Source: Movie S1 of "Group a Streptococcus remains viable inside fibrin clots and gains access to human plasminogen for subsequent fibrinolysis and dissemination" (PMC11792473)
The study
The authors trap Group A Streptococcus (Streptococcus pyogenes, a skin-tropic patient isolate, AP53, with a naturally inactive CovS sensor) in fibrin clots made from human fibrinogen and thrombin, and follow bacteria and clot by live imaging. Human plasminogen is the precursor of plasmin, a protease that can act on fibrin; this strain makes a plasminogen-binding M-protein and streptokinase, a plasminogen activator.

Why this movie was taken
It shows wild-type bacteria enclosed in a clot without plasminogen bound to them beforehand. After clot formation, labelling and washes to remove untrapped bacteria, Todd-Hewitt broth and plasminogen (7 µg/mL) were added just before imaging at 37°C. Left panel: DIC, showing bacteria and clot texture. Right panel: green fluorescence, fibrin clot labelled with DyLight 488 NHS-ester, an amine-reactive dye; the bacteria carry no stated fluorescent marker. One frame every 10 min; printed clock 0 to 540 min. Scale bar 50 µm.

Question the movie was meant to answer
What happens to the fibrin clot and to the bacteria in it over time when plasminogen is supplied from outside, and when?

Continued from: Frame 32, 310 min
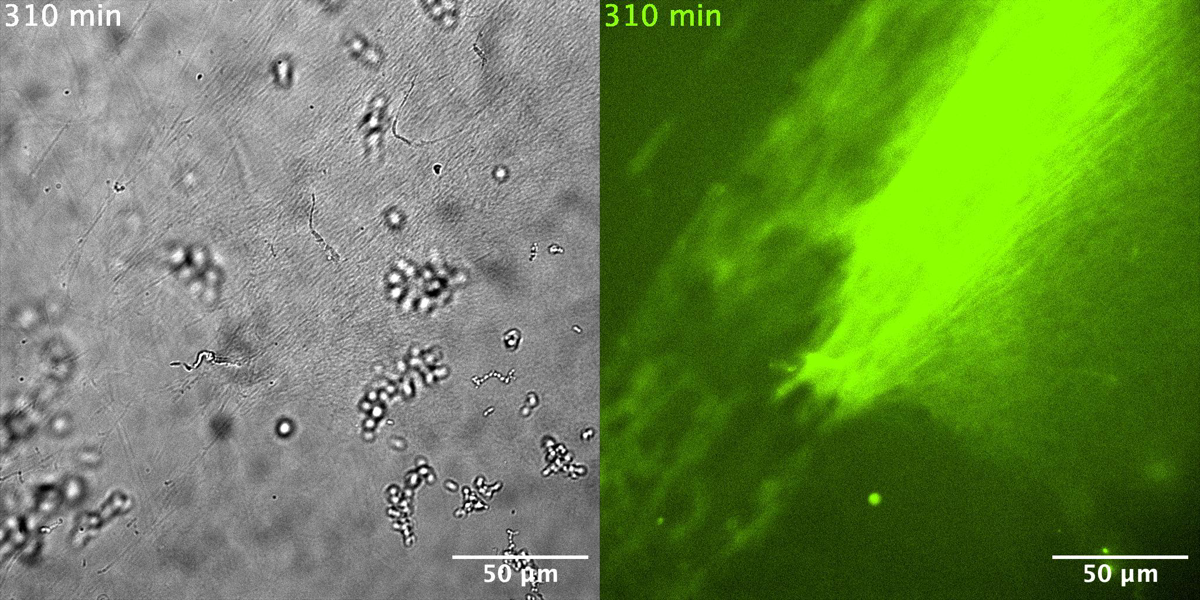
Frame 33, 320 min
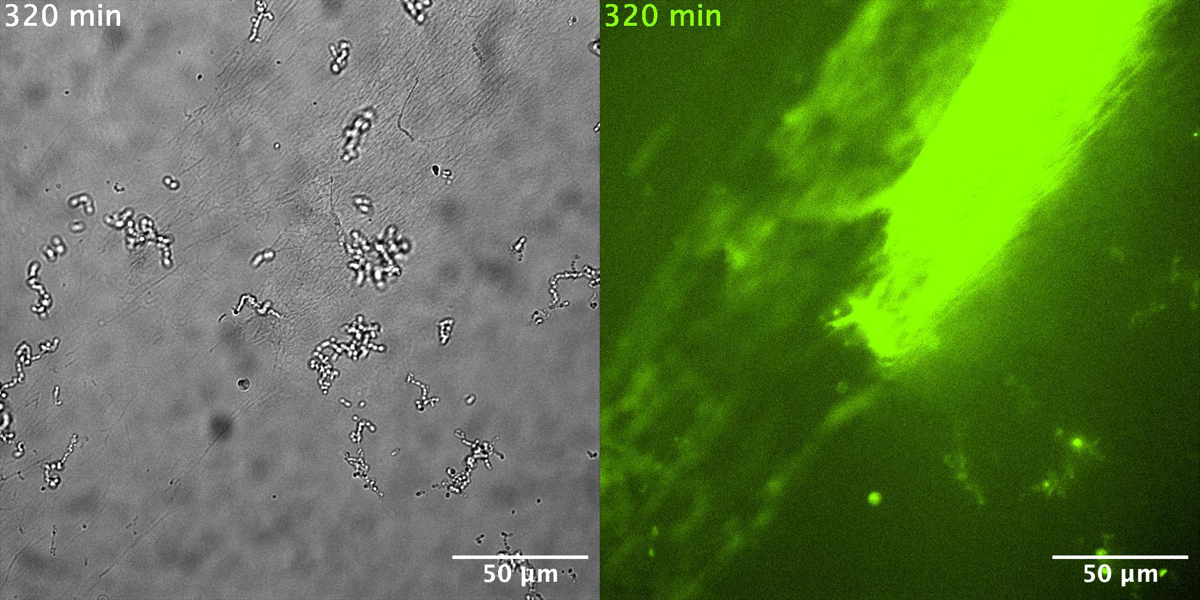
The clot is now coming apart: its dense aligned band has lost its hold below and is recoiling. The band's frayed tip pulls back roughly 20 µm along the fibre direction, and the kinked chain at the tip travels about 25 µm with it. Strands farther up the band shift much less, so this is probably shortening rather than drift. Fibrin fibres form in a prestrained state [PMC4340865], so plasmin cutting their anchoring strands would release stored tension. The band also narrows, and most labelled clot beside it in the former granular region disappears, leaving a sharp fibrous flank. Clusters there shift some 20 µm toward the band while a particle nearby stays put, so the failing mesh probably drags them sideways as it collapses. Patchy fibrin persists on the band's other side, so lysis is uneven.

More streptococcal clusters resolve as chains of cocci, probably because they settle into this plane as the gel's support fails. Their abundance probably reflects cells from other depths: no division is visible here, and in the same study fibrin-trapped bacteria of this strain did not grow significantly over 10 hours. Several clusters carry labelled spots or outlines, perhaps clinging fibrin or dye retained on originally labelled cells.

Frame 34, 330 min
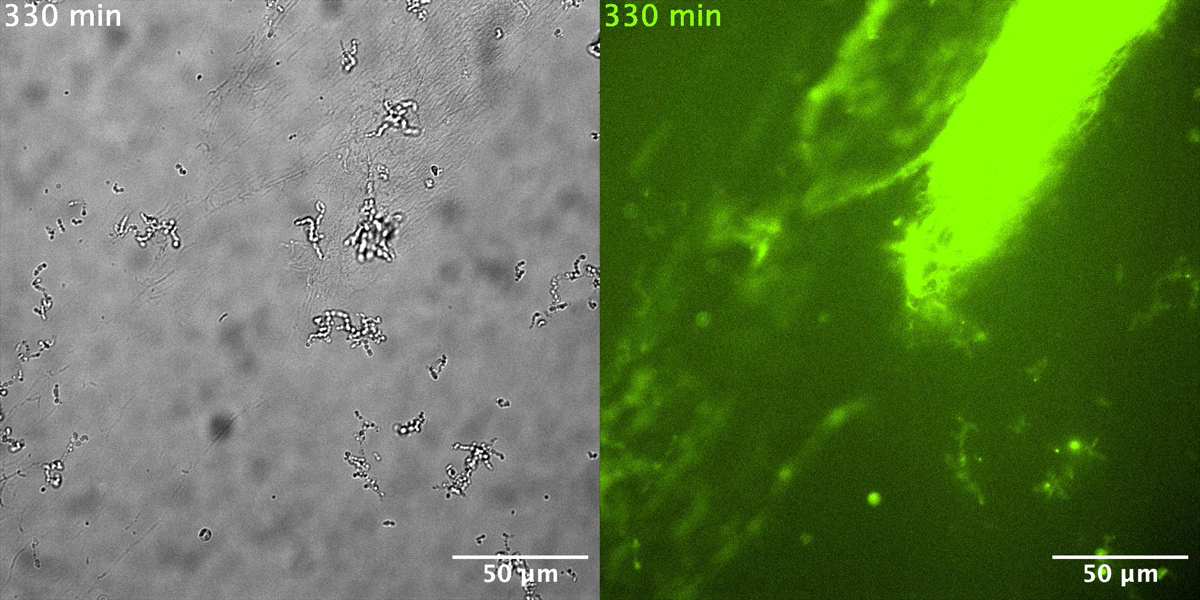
The dense fibrin band keeps recoiling as it loses more anchorage: its tip draws back roughly another 25 µm along the fibre direction. The kinked chain beside the tip travels about 35 µm while clusters beyond the band barely move, so this is real retraction and these cocci are still tethered to fibrin. A faint strand that ran from near the tip into the dim clot now ends free, suggesting that plasmin has cut or weakened this connection and released elastic tension.

The band also narrows, frays along its far flank and opens small dark gaps near its tip, so lysis and recoil probably act together; its saturated core may hide further thinning. On the other flank, diffuse fibrin gives way to sharper strands still joined to the band, perhaps residual fibres pulled taut. A torn, labelled fringe left at the tip overlaps a streptococcal cluster, supporting clinging fibrin there. Several clusters shift or rearrange as their support fails, but no division is clearly visible.

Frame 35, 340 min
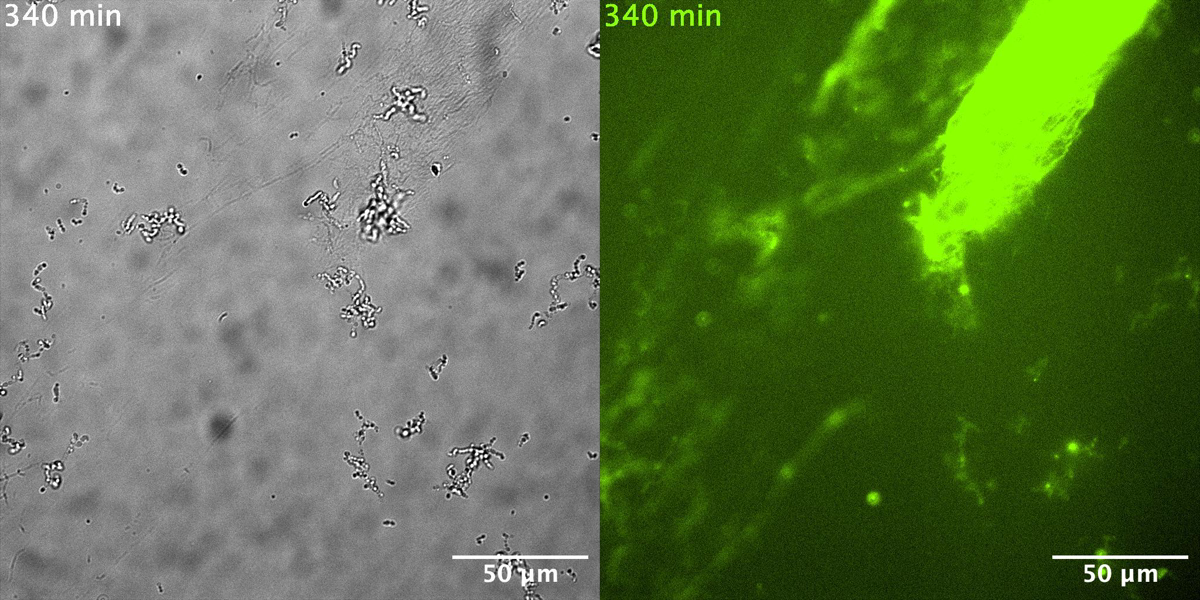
The dense fibrin band is still losing material and shortening, but its recoil has slowed: the tip draws back by roughly 15 µm and the chain beside it by about 10 µm, against 20–25 µm and 25–35 µm in each of the two previous intervals. Much of the stored tension has probably been released. Plasmin is still eroding the band, whose far flank has moved inward and opened from a fuzzy edge into a lacy mesh with dark gaps. The side strand remains attached but is fainter and more diffuse, which weakens my suggestion that it was being pulled taut; it may be thinning, slackening or leaving focus.

The torn fringe shows that fibrin still tethers some cocci. It narrows and draws toward the tip, and the cluster overlapping it folds from a wide row into a more compact, elongated group, while clusters farther below barely move. Groups beside the tip also travel with the band. This is passive hauling by fibrin, since *S. pyogenes* is non-motile; division is not evident here.

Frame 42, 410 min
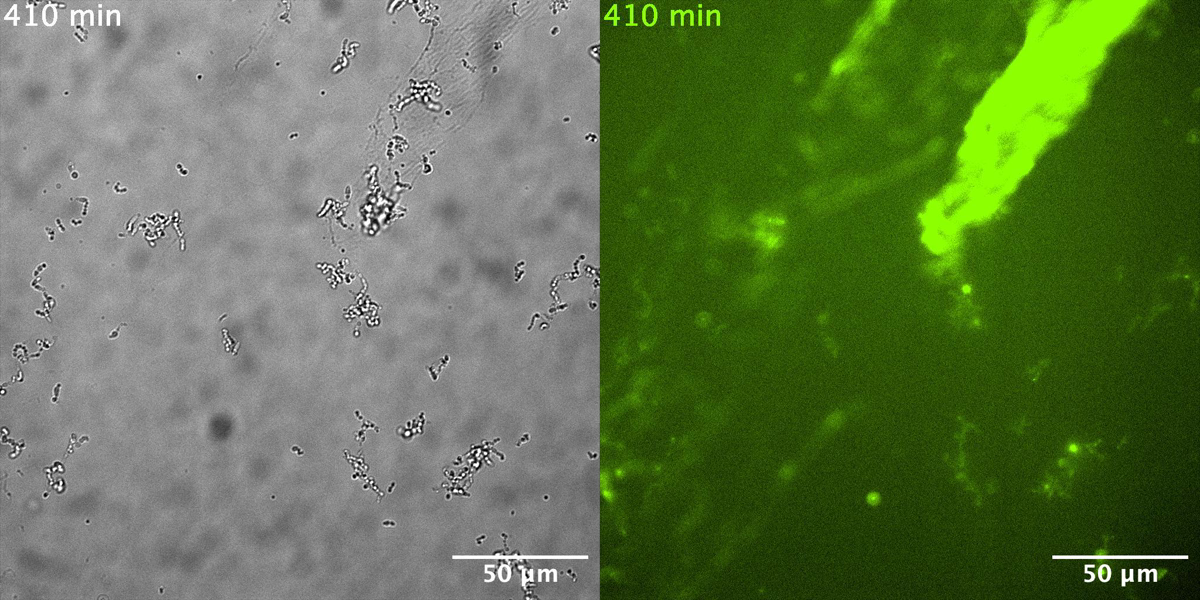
The dense fibrin band is still being lysed, but it now mainly loses width rather than length. Its tip has moved only about 3 µm in 70 minutes, so the fast elastic recoil is essentially over, while the band has narrowed by roughly 30%, nearly all of it before 380 minutes. Plasmin has probably removed the lacy far flank, and dark gaps and dimmer patches now appear within the saturated signal, showing that the core is thinning too. The streptococcal cluster on the near flank shifts inward with the band, so lateral collapse of the weakened mesh probably adds to digestion.

The side strand loses its connection to the band by 370 minutes and fades, which favours thinning and cutting over the tension I first proposed. Slower loss after that may reflect tightly packed remaining fibrin, declining plasmin activity or slackening itself, because single fibrin fibres that lose their strain are cut less readily [PMC4340865].

Most clusters barely move, including those still carrying labelled fringe near the tip, so lysis has not dispersed them. One small cluster settles into view by 350 minutes; clear growth remains unproven.

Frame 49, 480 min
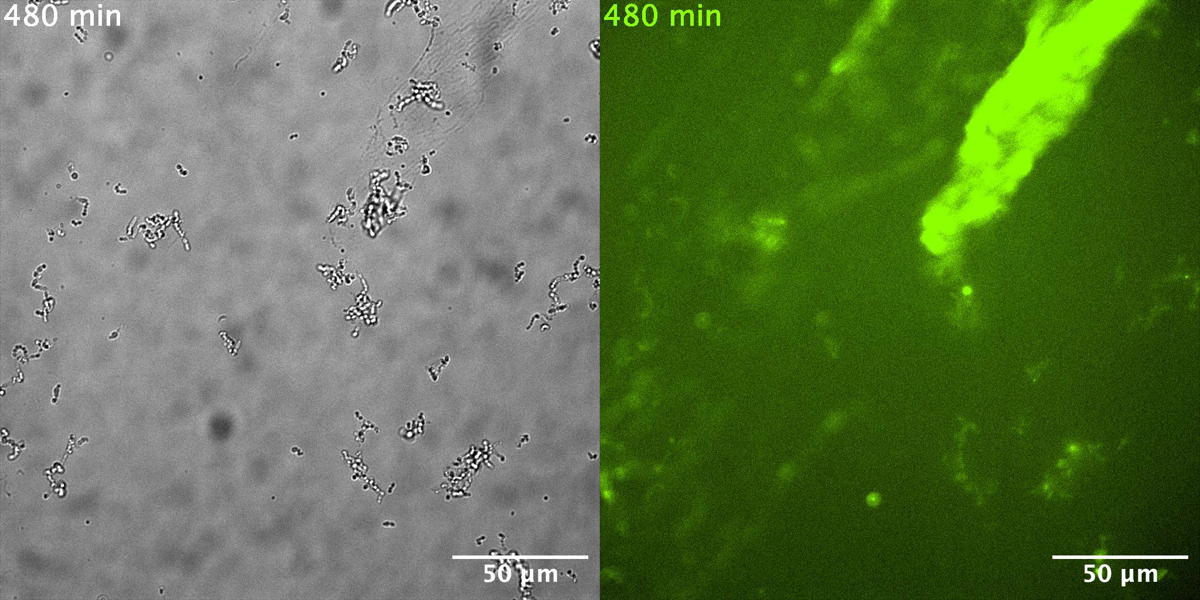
The dense fibrin remnant is now thinning slowly from within, and the fast phase of lysis is over. Its tip hardly moves in 70 minutes and its saturated area shrinks by only about 5%, while dark gaps and dimmer patches spread through the core and upper part of the labelled band. Remaining plasmin is probably cutting fibres throughout this porous bundle, although bleaching could add to the dimming. Declining plasmin activity, or slack, tightly packed fibrin that resists cutting, would explain the slow pace; the saturated display may hide further loss.

The streptococci are neither dispersing nor clearly multiplying. The cluster at the tip rearranges slightly, probably as its fibrin support slackens, while most others keep their positions and outlines, and their footprint changes by only a few per cent. Rich broth should allow visible enlargement in this time, so these cells are probably arrested or growing very slowly even though the gel no longer confines most of them. Labelled material on several clusters fades while the cocci stay put, so clinging fibrin is unlikely to be all that holds them; they may rest on the dish or adhere to each other.

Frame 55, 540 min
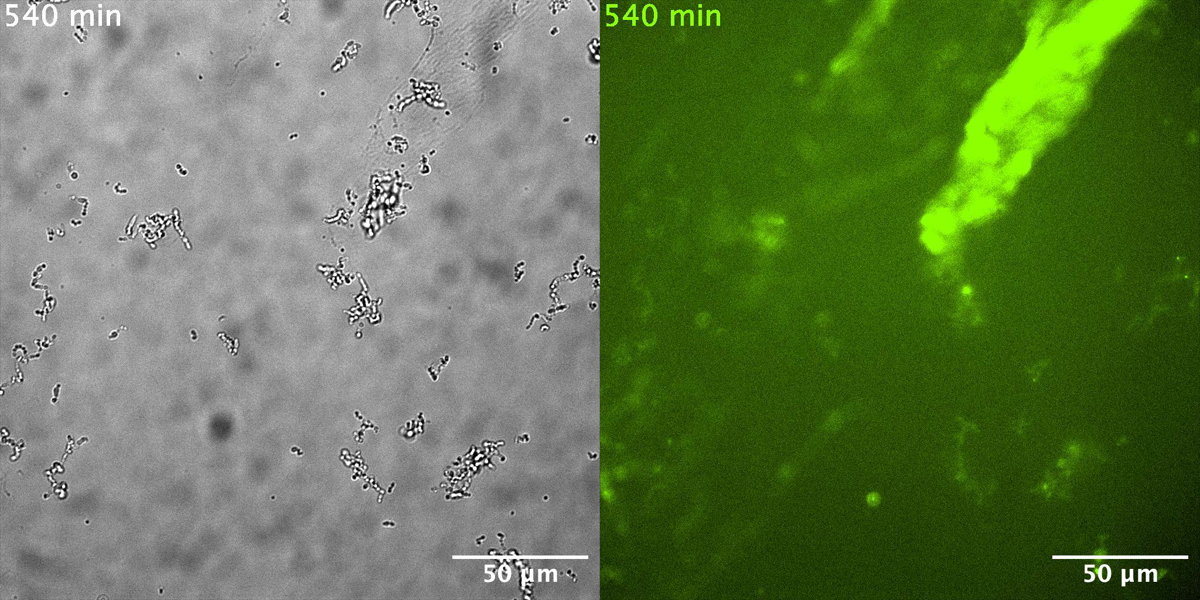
The dense fibrin remnant is being eroded only slowly, and lysis is still incomplete at 540 minutes. The band's tip holds its place and its flanks draw in slightly, while the dark gaps widen a little and the labelled fringe below the tip fades. Residual plasmin probably still nicks this bundle, although bleaching could contribute to the dimming. In this field, supplied plasminogen was followed by some five hours without visible opening, abrupt failure and recoil at about 310–340 minutes, then a long, slow tail.

A pair of cocci appears in the cleared area by 500 minutes and stays put, so bacteria are still settling from the liquid and sticking, probably to the dish or a residual film. That supports surface attachment as the reason other clusters keep their positions after losing the gel. The groups at the tip shift slightly, probably as their fibrin support slackens. Most clusters keep their outlines, with no clear division, so lysis has exposed the streptococci without dispersing them widely here.

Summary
Plasmin cuts fibrin, and streptokinase secreted by the streptococci can activate supplied human plasminogen, especially when M-protein holds it [PMC7948469], so trapped bacteria could dissolve their own clot. The movie shows the clot's fate but not the enzymes. From 0 to about 290 min no hole opened and the kinked chains stayed in place without clear growth. The network was not unchanged, however: from about 220 min the granular region thinned and its chain sank into focus, while the aligned fibres kept their texture. The labelled dense band brightened slowly, then faster around 280 min. The granular region lost most of its fibres between 300 and 310 min. The band then lost its lower anchorage and its tip recoiled roughly 20–25 µm in each of the next two intervals, and about 15 µm by 340 min. Stored elastic tension probably drove this, hauling tethered cocci along. Clusters of cocci came into view from 300 min, probably settling from higher up as the gel failed. The band narrowed by about 30% until 380 min, then eroded slowly. At 540 min a remnant persisted, and most clusters had kept their positions.

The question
The movie answers this partly. With plasminogen supplied from outside, the clot stayed unopened for about five hours (0, 120 and 280 min), opened at 300–310 min, and lost most of its fibrin in this field by 330 min. Lysis was incomplete at 540 min. The streptococci went from embedded to exposed, some still tethered to fibrin, and most stayed as clusters. More were visible later, mainly through settling: their footprint hardly changed after 410 min, and the study's companion movie of trapped wild-type bacteria shows no significant growth over 10 h. Wide dispersal was not seen. Bacterial streptokinase is the likely cause: in companion clips of streptokinase-deficient bacteria with plasminogen, fibrin persists from 420 to 600 min, and earlier work with this strain found rapid clot loss only with both plasminogen and streptokinase [PMC8230121]. This movie itself has no such control and covers one field and one plane.

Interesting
1. The clot failed abruptly and its band recoiled (310–340 min) after an hour or more of local thinning. Slow cutting may reach a threshold at which a prestrained network loses connection; fibrin fibres are known to form under strain [PMC4340865]. I am confident of the retraction, moderately of tension. Laser-cutting intact clots would test tension; a plasmin substrate reporter, with plasmin inhibitor and streptokinase-deficient controls, would test the delay.

2. The dense band brightened before it failed, and the companion wild-type movie with plasminogen also brightens for about 100 min before its fibrin signal collapses. Plasmin might loosen fibres and relieve dye quenching, or subsiding fibrin might gather in the focal plane; a field-wide focus drift is unlikely because reference objects stayed sharp, but illumination could contribute. Confidence in the mechanism is low. Unsaturated z-stacks, lighter labelling and fluorescence lifetime imaging would separate these.

3. Clusters kept their positions after losing the gel, some carrying labelled material. They may adhere to the dish, residual fibrin or each other, which could limit spread after lysis. I am confident that they stay, less so of why. Gentle flow, z-stacks, a viability stain and a separate bacterial label would distinguish adhesion, tethering and arrested growth.

